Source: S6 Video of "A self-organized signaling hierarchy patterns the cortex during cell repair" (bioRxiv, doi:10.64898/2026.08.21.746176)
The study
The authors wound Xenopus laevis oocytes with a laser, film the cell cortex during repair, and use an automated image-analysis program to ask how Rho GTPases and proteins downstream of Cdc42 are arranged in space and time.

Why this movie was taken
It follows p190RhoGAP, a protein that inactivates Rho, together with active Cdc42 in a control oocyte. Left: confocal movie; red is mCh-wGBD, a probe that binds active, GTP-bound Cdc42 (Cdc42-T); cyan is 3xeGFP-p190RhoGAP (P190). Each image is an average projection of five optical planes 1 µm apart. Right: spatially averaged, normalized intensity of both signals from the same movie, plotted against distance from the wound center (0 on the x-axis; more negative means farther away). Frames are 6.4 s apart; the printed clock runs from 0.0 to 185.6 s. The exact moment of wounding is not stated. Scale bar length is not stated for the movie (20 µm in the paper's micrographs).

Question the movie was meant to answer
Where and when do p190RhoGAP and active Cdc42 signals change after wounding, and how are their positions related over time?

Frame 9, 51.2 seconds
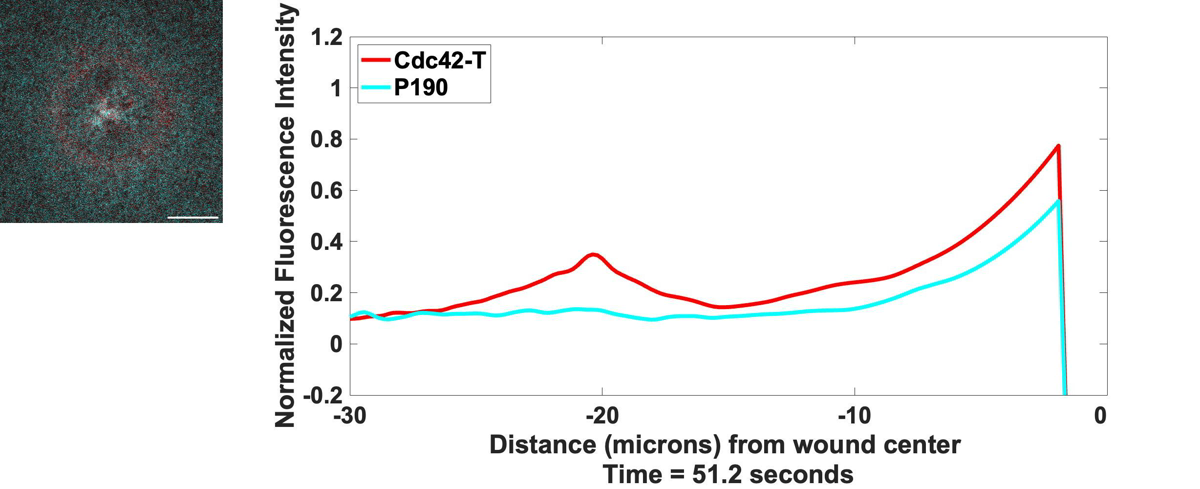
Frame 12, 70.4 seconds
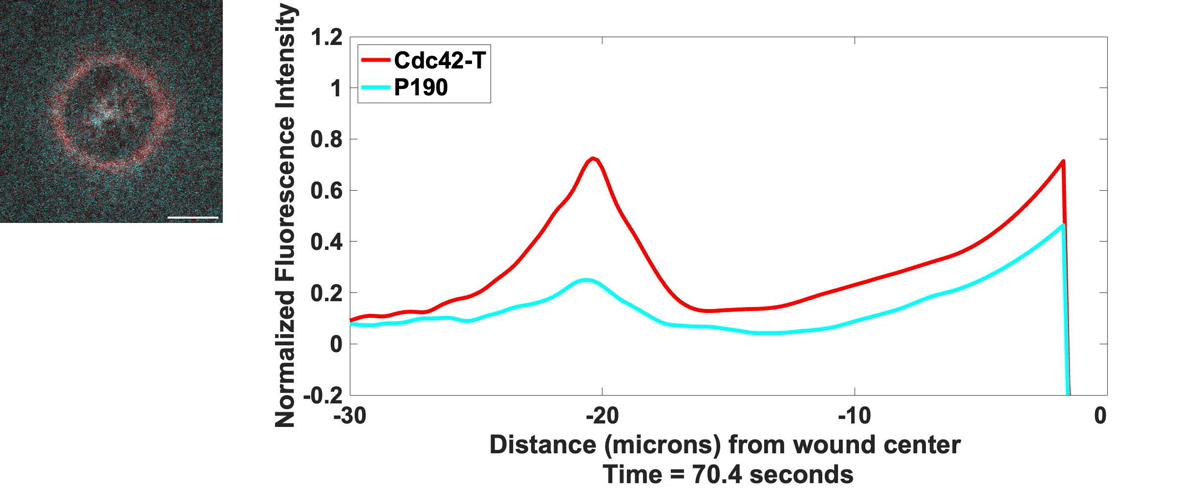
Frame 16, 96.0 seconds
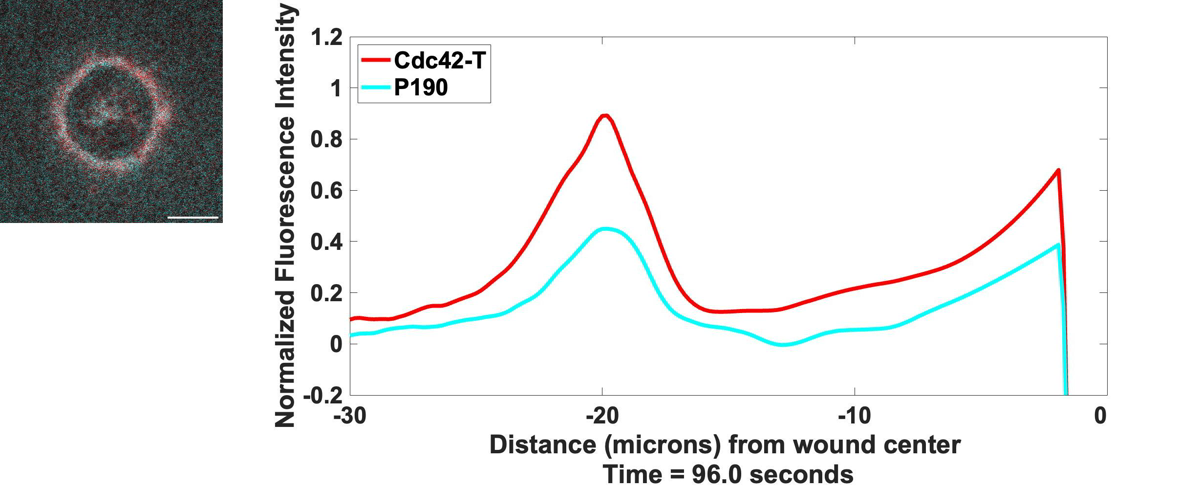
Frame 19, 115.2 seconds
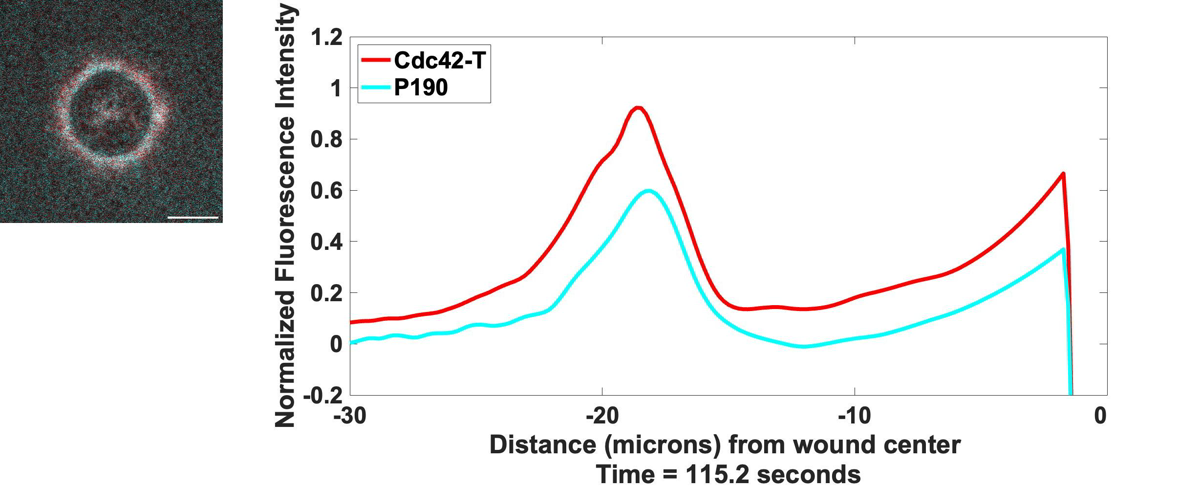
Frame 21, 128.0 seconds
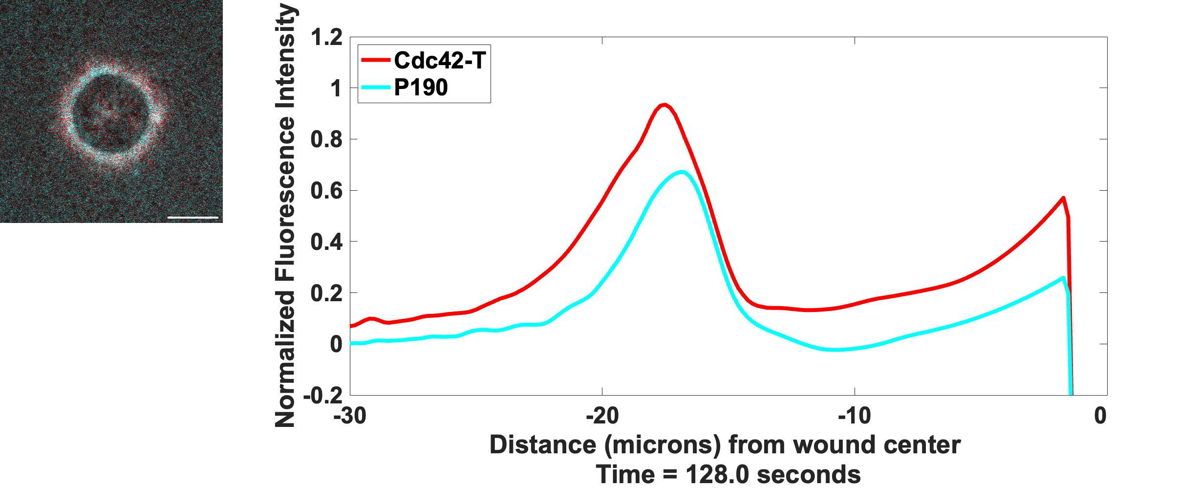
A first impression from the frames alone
P190RhoGAP moves inward through the Cdc42 zone before that zone starts to close. Seen in the profiles: between about 64 and 90 s the p190RhoGAP peak moves from about 21 to 19.8 µm, while the Cdc42-GTP peak stays near 20.2 to 20.4 µm. Clear inward movement of the Cdc42 peak starts only around 90 to 96 s. The GAP therefore changes position within a nearly stationary zone, which passive carriage by ring contraction does not explain. Inference: later p190RhoGAP may bind preferentially at the inner edge, for example to newly built actin, or an early outer-binding population may be overtaken by an inner one. The inner shift precedes closure, so it could be part of preparing the Rho-Cdc42 border rather than a consequence of closing. The early p190RhoGAP peak is weak and broad, so its position is uncertain by perhaps 0.5 µm.

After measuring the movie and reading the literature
Rho inhibitor shifts inward before ring clearly closes
In one wounded frog oocyte, the peak of the Rho-inactivating protein p190RhoGAP slid about 0.3 to 0.5 micrometres inward while the active-Cdc42 ring around the wound still stood still, but two of the stricter tests could not separate this early step from zero, and the paper already reports a forward shift of this kind.

When an oocyte is wounded, active Cdc42 forms a ring around active Rho. p190RhoGAP, which switches Rho off, joins the Cdc42 ring and ends at its inner side. The first reader saw the p190 peak slide inward while the Cdc42 ring stood still. The paper has one p190 movie, so this is one wound of one, and repetition could not be tested.

Two tests came out against a firm claim. Fitting the peak together with its sloping background shrinks the relative shift to 0.30 µm with an interval through zero. An index comparing inner and outer flanks shows no outward start, and its change between frames 11 and 14 is within error.

The rest supports a small shift. Digitised curves put p190 at 21.0 µm at 64 s and 20.0 µm at 90 s, with Cdc42 at 20.4 and 20.2. On the micrograph, the p190 peak moves 0.53 µm inward [0.38, 0.75] between frames 11-12 and 13-14 while Cdc42 moves 0.00 [-0.13, 0.15]. All 4 quadrants agree in direction. A synthetic ring that does not move shows 0.04 µm, although a steeper simulated background biases weak peaks outward by 0.2-0.4 µm. I accept 0.3-0.5 µm, about one pixel, but not that p190 starts behind Cdc42. From frame 13, p190 is measurably more inner-biased than Cdc42.

'Moves' is the wrong word: both flanks gain p190, the inner one faster. Contraction of a stationary ring does not explain that, although cortical flow was not imaged. The lead over closure is brief, because Cdc42's own growth turns inward over nearly the same frames.

The order does not generalise. Arp2/3, cofilin and cortactin also end at the front, but 0 of 3 cross before their rings move; they cross after 1.4, 2.4 and 2.4 µm of travel. By a stricter 0.2 µm criterion p190 itself qualifies only after 0.87 µm.

The paper states that these targets, p190 included, progressively concentrate at the front and that p190 polarization needs Rho. It plots mean time courses for the three sisters but p190 against Cdc42 only at 25% closure. The nearest other paper opened ties leading-edge p190 to branched actin, without wounds.

Most likely (65%) p190 is recruited or retained preferentially on the Rho-facing side; the cause is untested here. What is left as new is only the timing, which p190 peak position over time in the authors' 15 control wounds would settle.

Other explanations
1. Sloped baseline plus noise makes a weak p190 peak look outward at first, so the early step is apparent and real polarization starts at frame 13 or later (about 25%). For: simulated outward bias 0.2-0.37 µm at frame 11, fit interval through zero, flank index not outward at frame 11. Against: the injected stationary ring shifts only 0.04 µm.
2. Passive carriage: about 10%. Cdc42-T does not move in frames 11-14 and the outer flank gains p190; but cortical flow under a stationary Cdc42 wave is not imaged.
3. Same event as Cdc42's own inner growth (overlaps with the main explanation): two-frame increments of Cdc42-T turn inward over frames 11-15 (centroid 20.8, 20.3, 19.2 µm) with p190 increments at 20.4, 20.2, 19.6. The lead over closure is then one or two frames at most.
4. Delay behind a moving Cdc42 wave: predicts p190 behind the zone, opposite to its later place.
5. Registration or sequential scanning: a fixed offset on a stationary ring cannot change with time.

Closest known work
Nearest: the source preprint (opened): same frontward shift for the class, p190 included. Left as new: only that the p190 shift may start while the ring is stationary, in 1 wound.
PMC6830327 (opened in passages): p190RhoGAP leaves the leading edge when Arp2/3 is inhibited, with less cortactin binding. Same: branched actin positions p190. Differs: no wound, no time course inside a Cdc42 zone.
PMC6910828 (abstract only): RhoGDI and Rho GTPase patterning; not p190.
PMC10036328 (abstract only): Rac/SCAR in Drosophila cell wounds; no p190.
Six searches of open titles and abstracts found none timing p190 against wound closure.

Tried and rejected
Transport of bound p190: rejected, the outer flank still gains signal. Wholly a baseline artefact: disfavoured by the injected-ring control but not excluded, since the fit and the flank index shrink the early step. A separate early phase: not supported, the offset grows smoothly. p190 starting behind Cdc42: not secure. Same order in sister targets: not found, 0 of 3. Frame 10 p190 position: abandoned, too weak (interval -1.35 to 0.11). The first Arp2/3 pass locked onto the wound centre and was redone.

